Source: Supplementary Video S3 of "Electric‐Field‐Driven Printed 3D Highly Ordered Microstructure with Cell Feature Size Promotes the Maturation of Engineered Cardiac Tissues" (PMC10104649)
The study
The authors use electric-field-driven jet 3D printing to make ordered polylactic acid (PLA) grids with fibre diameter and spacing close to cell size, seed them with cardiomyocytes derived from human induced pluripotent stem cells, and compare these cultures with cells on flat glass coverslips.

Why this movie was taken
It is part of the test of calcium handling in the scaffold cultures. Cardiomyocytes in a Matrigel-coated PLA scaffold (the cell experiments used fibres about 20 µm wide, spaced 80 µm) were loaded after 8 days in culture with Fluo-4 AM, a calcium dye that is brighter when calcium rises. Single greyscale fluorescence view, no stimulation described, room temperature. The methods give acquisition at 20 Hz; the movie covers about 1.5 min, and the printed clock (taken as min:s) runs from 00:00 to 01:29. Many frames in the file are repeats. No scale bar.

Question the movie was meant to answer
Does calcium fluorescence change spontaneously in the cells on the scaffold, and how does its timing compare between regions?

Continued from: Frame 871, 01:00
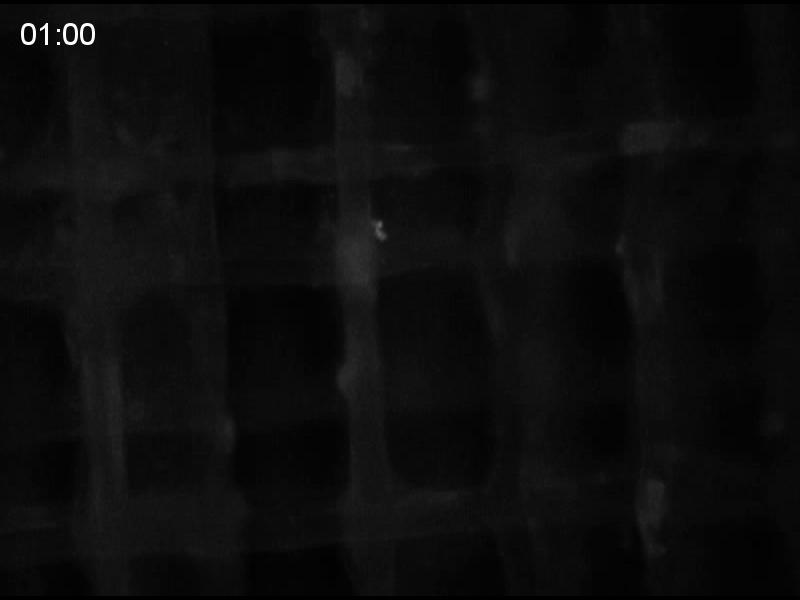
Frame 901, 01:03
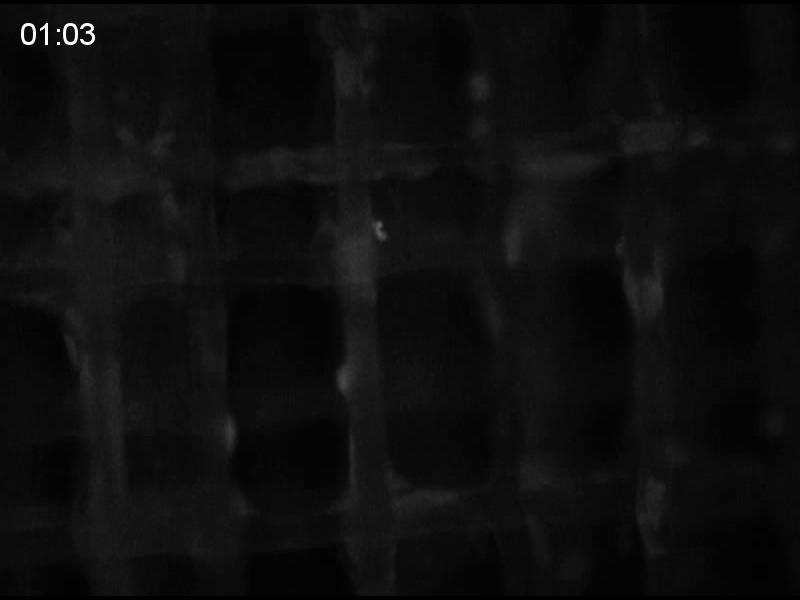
The cardiomyocytes are still beating. After the long flat diastole, they release calcium again across the whole visible network, so the quiet stretch up to 01:00 was a pause and not a lasting stop. Fluo-4 stays low into 01:01, jumps to a strong high before that second ends, remains well up early in 01:02 and has mostly fallen by 01:03. About 13.6 s separate this onset from the one at 00:48, nearly three times the previous interval, with no beat between them. A single missed initiation would account for only part of that gap, so the pacemaker probably failed more than once or slowed abruptly.

The upper-left branched cells, pore-corner bridges and right-hand cluster are already about two-thirds up in the first raised view, with no side clearly ahead, so the leading site stays hidden. The right-hand cluster then holds its signal while several left and lower pore linings fade, which again favours slower local calcium kinetics. The gain over rest is close to that of earlier beats in proportion, so neither dye loss nor depleted calcium stores explains the silence.

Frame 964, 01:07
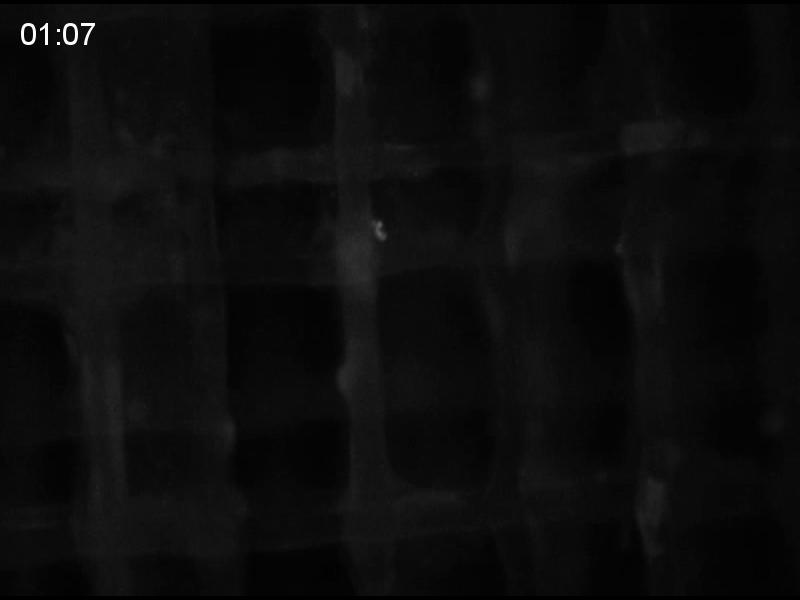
The cardiomyocytes finish clearing calcium from the 01:01 beat and then stay in diastole, with no new transient by 01:07. Fluo-4 in the right-hand cluster and the pore linings beside it fades through 01:03 and 01:04, then stays almost flat near baseline from 01:05. A faint gain in one lining at 01:07 is too small to call an onset.

Nearly 6 s have now passed since the last release. This rest is longer than the 4 to 5 s cycles before the 13 s pause but so far much shorter than that pause. The network has therefore not simply gone back to its earlier rate. Pacemaker activity is probably still slow, though an excitation that failed to spread into this field would look similar.

At the upper right crossing, small cells fade with the beat beside a nearly constant block, so active and non-cycling cells probably lie side by side.

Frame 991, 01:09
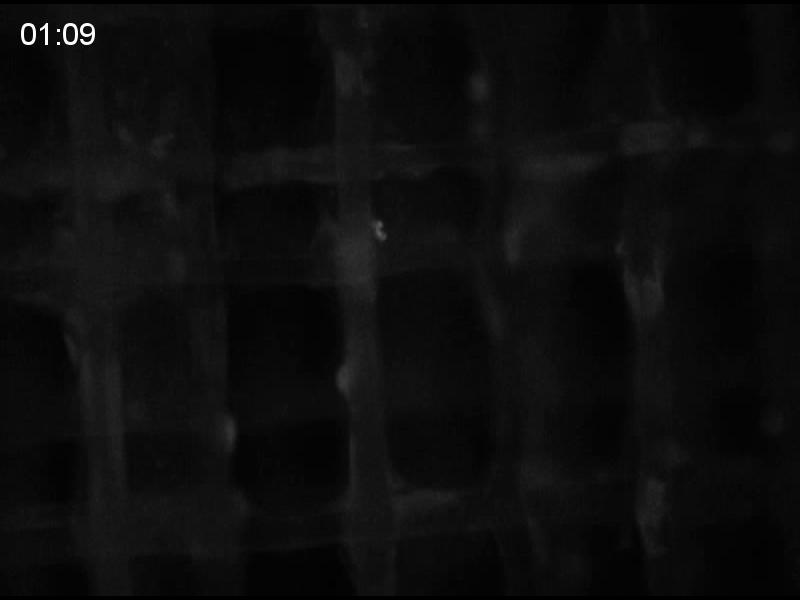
The cardiomyocytes end their rest with another spontaneous beat across the whole visible network. Fluo-4 is at baseline early in the 01:07 second, well up on the active struts and pore linings about a third of a second later, strongest early in 01:08, and mostly faded by 01:09. Clearance is not quite complete: the right-hand cluster and several linings still hold about 15% of their gain.

About 5.9 s separate this release from the one at 01:01, an instantaneous rate near 10 beats per minute. That is slower than any beat-to-beat interval before the 13.6 s pause, but far shorter than the pause itself. Since the decay still takes about a second, the lengthening is again in diastole, probably through slower pacemaker depolarisation.

The first raised view catches the beat at its start, and the lead has switched sides. The upper-left branched cells and upper strut have covered about a quarter of their rise, while the right-hand cluster and lower-right strut have covered about an eighth. At the same stage at 00:43 the right side led. Excitation therefore probably enters this view from different sides in different beats, with a lag of roughly 0.05 s across it. The right-hand cluster also fades later, again suggesting slower local calcium kinetics.

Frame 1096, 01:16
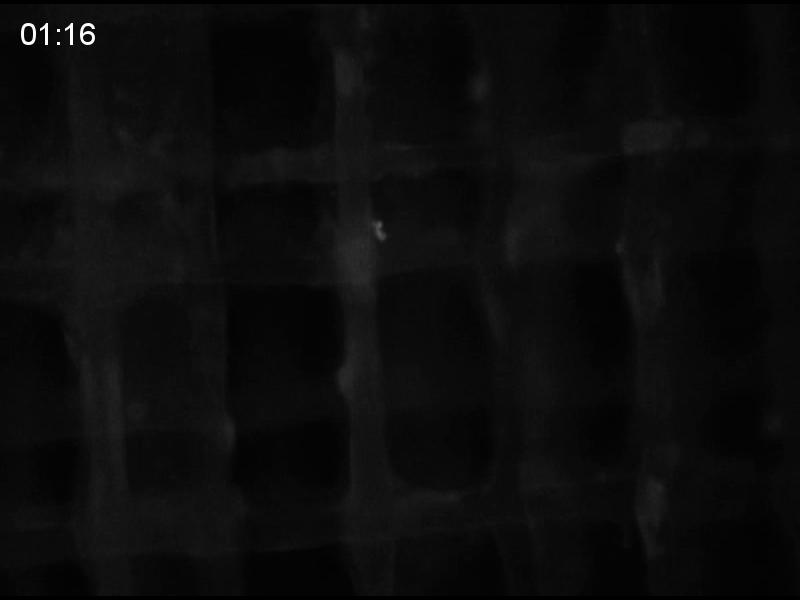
The cardiomyocytes finish removing calcium from the 01:07 beat and then remain in diastole through 01:16. Fluo-4 fades by 01:10 in the right-hand cluster and in the lining beneath the neighbouring upper strut, is close to baseline by 01:11, and stays almost flat afterwards. This low, slowing tail fits calcium clearance weakening as cytosolic calcium approaches rest.

About 9 s have now passed since that release, longer than the 6 s interval before it but shorter than the 13 s pause before 01:01. No beat, full or partial, interrupts the rest, so this is a real pause and the rhythm has become irregular as well as slow. Pacemaker depolarisation that reaches threshold late or fails could explain it, as could firing outside the view that does not spread in. No region shows clear activity of its own while the rest is quiet, so the separate struts are not running hidden local rhythms.

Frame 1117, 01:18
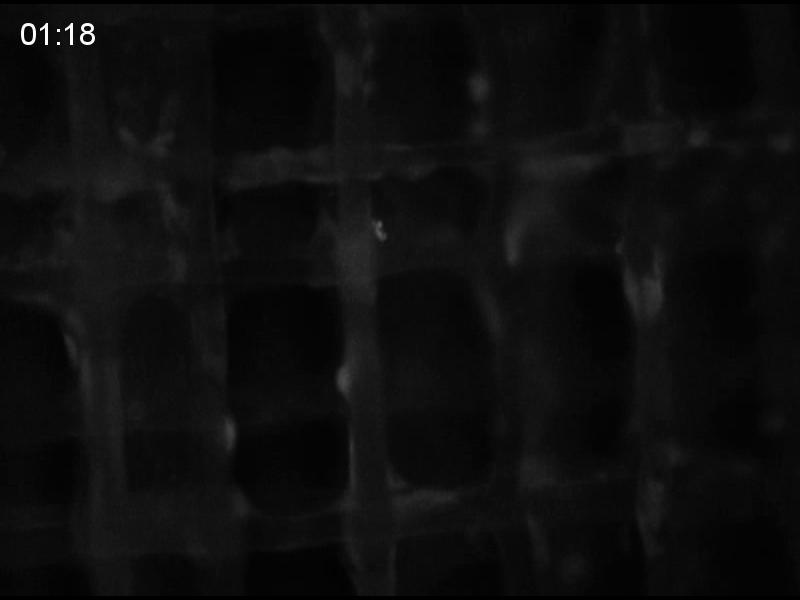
The cardiomyocytes end the long pause with another network-wide calcium transient, about 9 s after the 01:07 release. Fluo-4 is at baseline early in the 01:16 second, well up across the active struts and pore linings before that second ends, and strongest early in 01:17. It falls clearly by the end of that second and leaves a residue at 01:18. Release and the early phase of removal therefore remain quick, and the added time is again diastole. Sarcoplasmic reticulum stores were evidently still sufficient, so failing pacemaker depolarisation remains the likelier reason for the wait.

The upper-left branched cells, central bridges and right-hand cluster are all raised in the first view, which again fits coupling. The left cells are slightly further along, as they were at 01:07, so excitation may again have come from that side, although the view is too late in the rise to be sure. The right-hand cluster gains more and holds its signal longer, as expected from slower local calcium kinetics. After intervals near 4.8, 13.6 and 5.9 s, this 9 s interval is not a smooth continuation of the early slowing. Initiation itself has become unreliable.

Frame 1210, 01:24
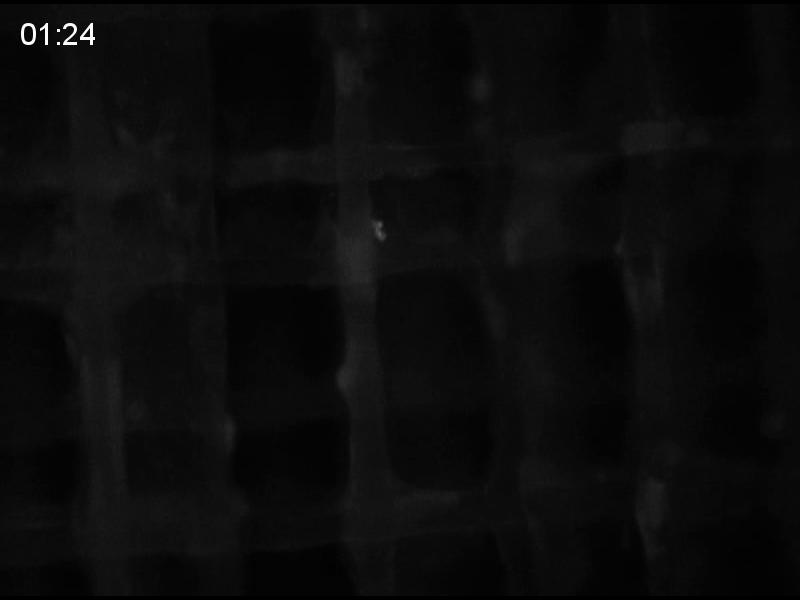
The cardiomyocytes finish clearing the 01:16 transient and then stay in diastole, with no new release by 01:24. Fluo-4 in the right-hand cluster, the neighbouring pore lining and the upper strut loses most of its residue by 01:19, creeps down a little further by 01:20, and is then essentially flat. Calcium removal, probably by SERCA and the sodium-calcium exchanger, is therefore complete within about 4 s of onset even in the slower right-hand cells, so incomplete clearance is unlikely to be what delays the next beat.

About 8 s have passed since that release. This is still within the previous interval of about 9 s, so the rest fits the slowed, irregular rhythm and does not show that beating has stopped. Slow or failing pacemaker depolarisation remains the likely cause, though Fluo-4 cannot show it. No strut fires alone at any point during the rest, so there is no sign of independent local rhythms.

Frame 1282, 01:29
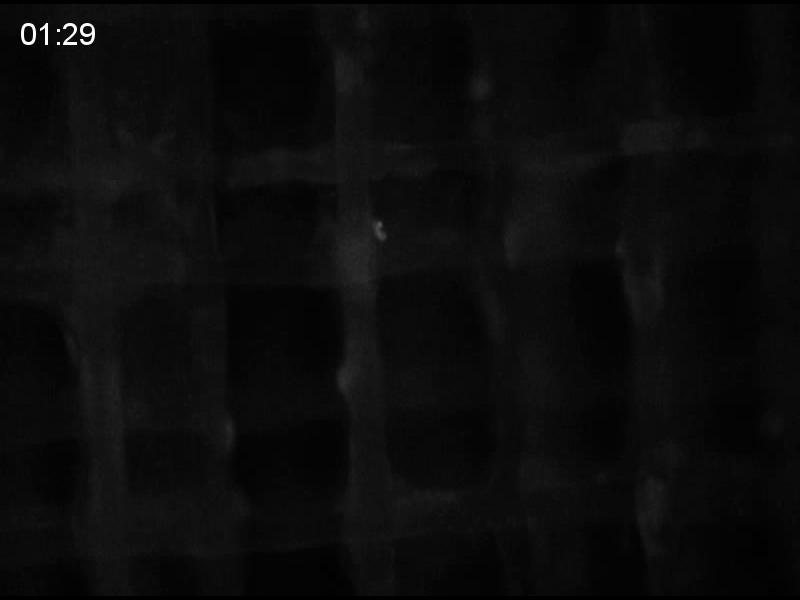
The cardiomyocytes fire one more spontaneous beat across the whole visible network, then return to diastole for the rest of the recording. Fluo-4 leaves baseline late in the 01:24 second, is high at 01:25 on the upper-left branched cells, upper strut, pore-corner bridges and right-hand cluster, loses most of that by 01:26, and is nearly flat from 01:27 to 01:29.

This release comes about 8 s after the 01:16 beat, slightly sooner than the 9 s before it. The network now beats about seven times per minute, with intervals that no longer lengthen steadily. The signal gains over half of its resting level, as in the first beats, although resting brightness has fallen by about a third overall and by about half in the compact patches. The smaller absolute peak therefore probably reflects bleaching or dye loss, not weaker release. Slower or less reliable pacemaker depolarisation remains the likely cause of the long rests, with cooling or light and dye stress as possible contributors.

Early in the rise the upper-left cells are ahead of the right-hand cluster, 54% against 39% of their gain, as in the two beats before. The right-hand cluster and neighbouring lining again keep more signal at 01:26, supporting slower local calcium kinetics. The regions shared every beat, as expected of a coupled network led from different sides at different times.

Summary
Human iPSC-derived cardiomyocytes along the scaffold struts and pore corners fired repeated, spontaneous calcium transients: 19 complete beats plus the tail of one at the start. Fluo-4 peaked 0.6 to 0.8 s after onset in each beat, probably as calcium entry triggered sarcoplasmic reticulum release. It then lost most of its gain in about a second, with a slower tail, probably through SERCA and the sodium-calcium exchanger.

Intervals were about 2.7 s at first (00:02 to 00:18), 3 to 3.6 s by 00:31, 4 s by 00:43 and 4.8 s at 00:48. A true pause of 13.6 s followed, then beats at 01:01, 01:07, 01:16 and 01:24, about 6, 9 and 8 s apart. The rhythm first slowed steadily and then became irregular.

The added time was diastole, so slower or failing pacemaker depolarisation is the likely cause. Each beat kept a similar gain over rest, 55 to 62% across the field, while resting signal fell by about a third and by about half in weakly responding patches. The falling peaks therefore mostly reflect bleaching or dye loss. At 01:29 the cells were at rest again.

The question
Calcium fluorescence clearly changes spontaneously: with no described pacing, the same active regions brighten and fade repeatedly, as at 00:07 to 00:09, 00:15 to 00:17 and 01:24 to 01:26.

Regions on separate struts beat one-for-one. They typically reach half-rise within about 0.1 s of each other, and none fires alone during the long rests, which fits electrical coupling. Small lags are visible when a view catches a beat at its start. The right and lower-right cells led at 00:21, 00:24 and 00:43, and the upper-left cells led at 01:07 and 01:24. The colour-coded copy of the recording (video S4) shows the same reversal and an upper-left lead at 00:07. Lags are about 0.05 to 0.1 s across the view. The direction of entry therefore changes, but the pacemaker may lie outside the field, and about five views per second cannot give conduction speed. This movie alone offers no comparison with coverslips.

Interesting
First, the rhythm slows about threefold and becomes irregular while beat shape and relative size persist. A culture at 14 days (video S5) also slowed, from 2.4 to 3.7 s per beat in a minute, as its resting signal fell, which points to something shared by the recordings, such as light, dye or cooling. In other iPSC-derived cardiomyocytes beating slows linearly with cooling and extrapolates to a stop near 21 °C [PMC10098744], so small temperature drops could matter. I am confident of the slowing, not its cause. Repeating at 37 °C, with lower light or dye and with voltage imaging, would separate these; pacing would test whether the tissue can still follow faster rates.

Second, the leading side switches between beats. Competing pacemaker sites of similar rate, with the fastest one changing as the cells slow, are moderately likely; a single outside source reaching the field by different routes is the alternative. Full-rate activation maps over a wider field, and cutting a strut between the two sides, would distinguish them.

Third, the right-hand cluster and a few pore linings take about 0.15 s longer to lose 80% of their gain than the upper-left cells, even in beats where the right side leads. Slower calcium removal or different maturity there is likely, though focus could contribute. Some nearby compact patches change by only about 10 to 25%, possibly damaged cells, non-myocytes or dye deposits lit by active neighbours; these identities are guesses. SERCA2a, troponin, connexin-43 and viability staining would test them.

